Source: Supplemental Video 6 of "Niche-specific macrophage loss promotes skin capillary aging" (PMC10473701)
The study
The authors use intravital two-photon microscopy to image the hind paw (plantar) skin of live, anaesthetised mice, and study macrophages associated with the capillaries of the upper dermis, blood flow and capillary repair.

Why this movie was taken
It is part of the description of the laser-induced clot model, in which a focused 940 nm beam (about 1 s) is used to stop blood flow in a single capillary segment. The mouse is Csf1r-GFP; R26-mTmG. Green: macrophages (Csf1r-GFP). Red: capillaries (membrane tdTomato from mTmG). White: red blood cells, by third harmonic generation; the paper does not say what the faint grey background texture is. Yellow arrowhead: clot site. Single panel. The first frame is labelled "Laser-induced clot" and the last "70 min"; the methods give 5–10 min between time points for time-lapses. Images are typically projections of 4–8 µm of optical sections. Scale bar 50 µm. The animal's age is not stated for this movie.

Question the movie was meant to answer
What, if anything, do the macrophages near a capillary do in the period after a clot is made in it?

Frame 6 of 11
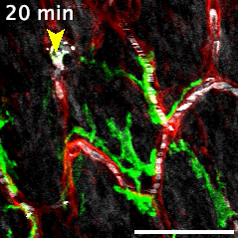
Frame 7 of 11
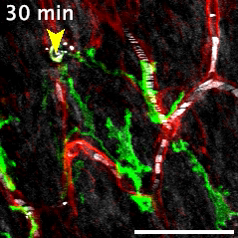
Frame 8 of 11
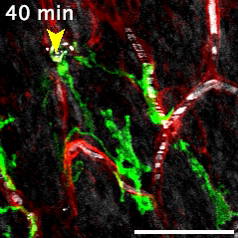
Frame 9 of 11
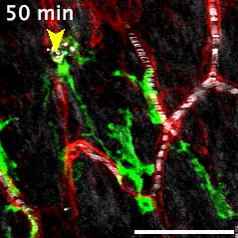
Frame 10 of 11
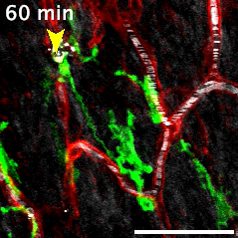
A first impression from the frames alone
Macrophage tip replaces the packed red-cell column next to the clot. In frames 1–6 a dense pale red-cell column fills the vessel just under the plug. By frame 7 that short stretch has lost its column and holds a faint GFP patch. From frame 8 a bright knob sits there, in line with the vessel and between the plug and the still-visible wall below. Trapped red cells further down keep their arrangement for longer. The earlier notes treated the red cells as unchanged and the knob as contact only. Macrophages are known to take up damaged red cells. The tip could be removing cells next to the clot, entering through a broken wall, or pressing on a collapsed segment from outside. The frames do not show which.

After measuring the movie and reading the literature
Macrophage tip fills emptied capillary stretch below clot
In one filmed clot, the red blood cells packed just below it vanished between 20 and 30 minutes and a macrophage tip then occupied that spot, but whether the macrophage removed them cannot be told from this movie.

This is one clot in one movie, and no z-stack or macrophage-free movie exists to test the cause. What follows separates what is seen from what is guessed.

A brief laser pulse plugs a skin capillary and red cells pile up below. The first reader saw the pile disappear and a macrophage tip take its place. Both are real. The bright area just under the plug is 61-69 pixels to 20 min and 1 pixel at 30 min. Green there is absent to 20 min, faint at 30 min and strong from 40 min. Fine tissue texture beside the clot matches across this step as well as later (0.90; flipped control 0.14), so refocusing is unlikely.

Two details need narrowing. The knob's centre is about 3 um to one side of the vessel axis and it covers at most 61% of the old column. The lower red cells outlast the upper ones but fade throughout and are gone by 70 min.

Did the macrophage remove the cells? Of three red-cell columns around this clot, two lost signal with little or no macrophage over them: the right arm by 10 min, with the nearest macrophage 13 um away, and the lower cells over 70 min. At 30 min bright green covered only 3 of the vanished column's 90 pixels. I therefore lean, at about even odds, towards loss that does not need contact, followed by a tip moving onto a damaged stretch. Several results weaken this. The tissue plane changed between 0 and 10 min (match 0.72), and the right arm joins another vessel, so its loss may be defocus or flow. In movie 3, two of three stalled groups kept their signal for 50 min. Ten minutes is long enough for unseen removal.

A red focus grows within the knob (51 to 143), which could be swallowed membrane. But 27-39% of other green pixels are as red, mostly cells lying over vessels, so it is not specific. No red-cell signal was found inside the knob, though compression limits that.

The source paper already prints the event. Figure 2e appears to be the same field: column at 0 hr, knob at 1 hr, much debris on Day 2. The text reports red-cell engulfment by these macrophages, with ablation and Rac1 experiments at days. Single stills of macrophage-ablated clots also show dark stretches near the clot. All clot figures of the preprint were opened; none shows minute-scale order. What remains is a 10-minute ordering from one clot: real, mostly known, mechanism undecided.

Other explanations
A. Macrophage removes the cells next to the plug: about 33%. For: loss and first GFP fall in the same interval at this spot; the authors report CAMs containing RBC debris and more unengulfed debris with Rac1 loss (Fig 3e-f); red focus in the knob. Against: no THG-bright material in the knob (blue about 35-60 across it against >200 in the plug), though compression under green makes weak THG unreadable; abundant white debris at this site on Day 2, so no lasting clearance.
B. Macrophage presses on the segment from outside: about 12%. For: knob 2.5-3.5 um off axis. Against: the column had gone before the bulk of the knob arrived. Needs orthogonal views, not available.
C. Focus or display artefact at the 20-30 min step: about 5%. Against: texture match 0.90 and neighbours stable. One distant patch matched poorly at 10-20 min (0.19), not at 20-30 min (0.89).

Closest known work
PMC10473701 (source, opened): nearest. Same field printed, CAM recruitment and RBC engulfment; differs in giving hours to days, not 10-min order. What is left: the 20-30 min order and contact-free loss, from one clot.
PMC12675291 (Nature version, opened as passages): same claims; likens the response to macrophage cloaking of laser damage.
PMC10647121 (opened as passages): oxidised red cells stalled in mouse brain capillaries, microglial response, clearance proposed by endothelial erythrophagocytosis; no laser clot, other tissue.
PMC7671188 (search abstract only): endothelial engulfment of microemboli (angiophagy), a non-macrophage route.
PMC3197572 (search abstract only): laser microhemorrhage in cortex.

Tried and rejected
Clot-only registration failed at 0-20 min because the plug changed shape; fixed coordinates were used, with whole-field drift under 3 px. The first focus check used the red channel and was too lenient; fine texture with a flipped control replaced it and weakened the right-arm comparison. Stalled cells in movie 3: 192 to 229, 80 to 84, and 367 to 181 px; no injury, so not a clot control, and it goes partly against spontaneous fading. Movie 5 has no clot. THG inside the knob: none above compression noise. The red focus was compared with other macrophages and is not specific.

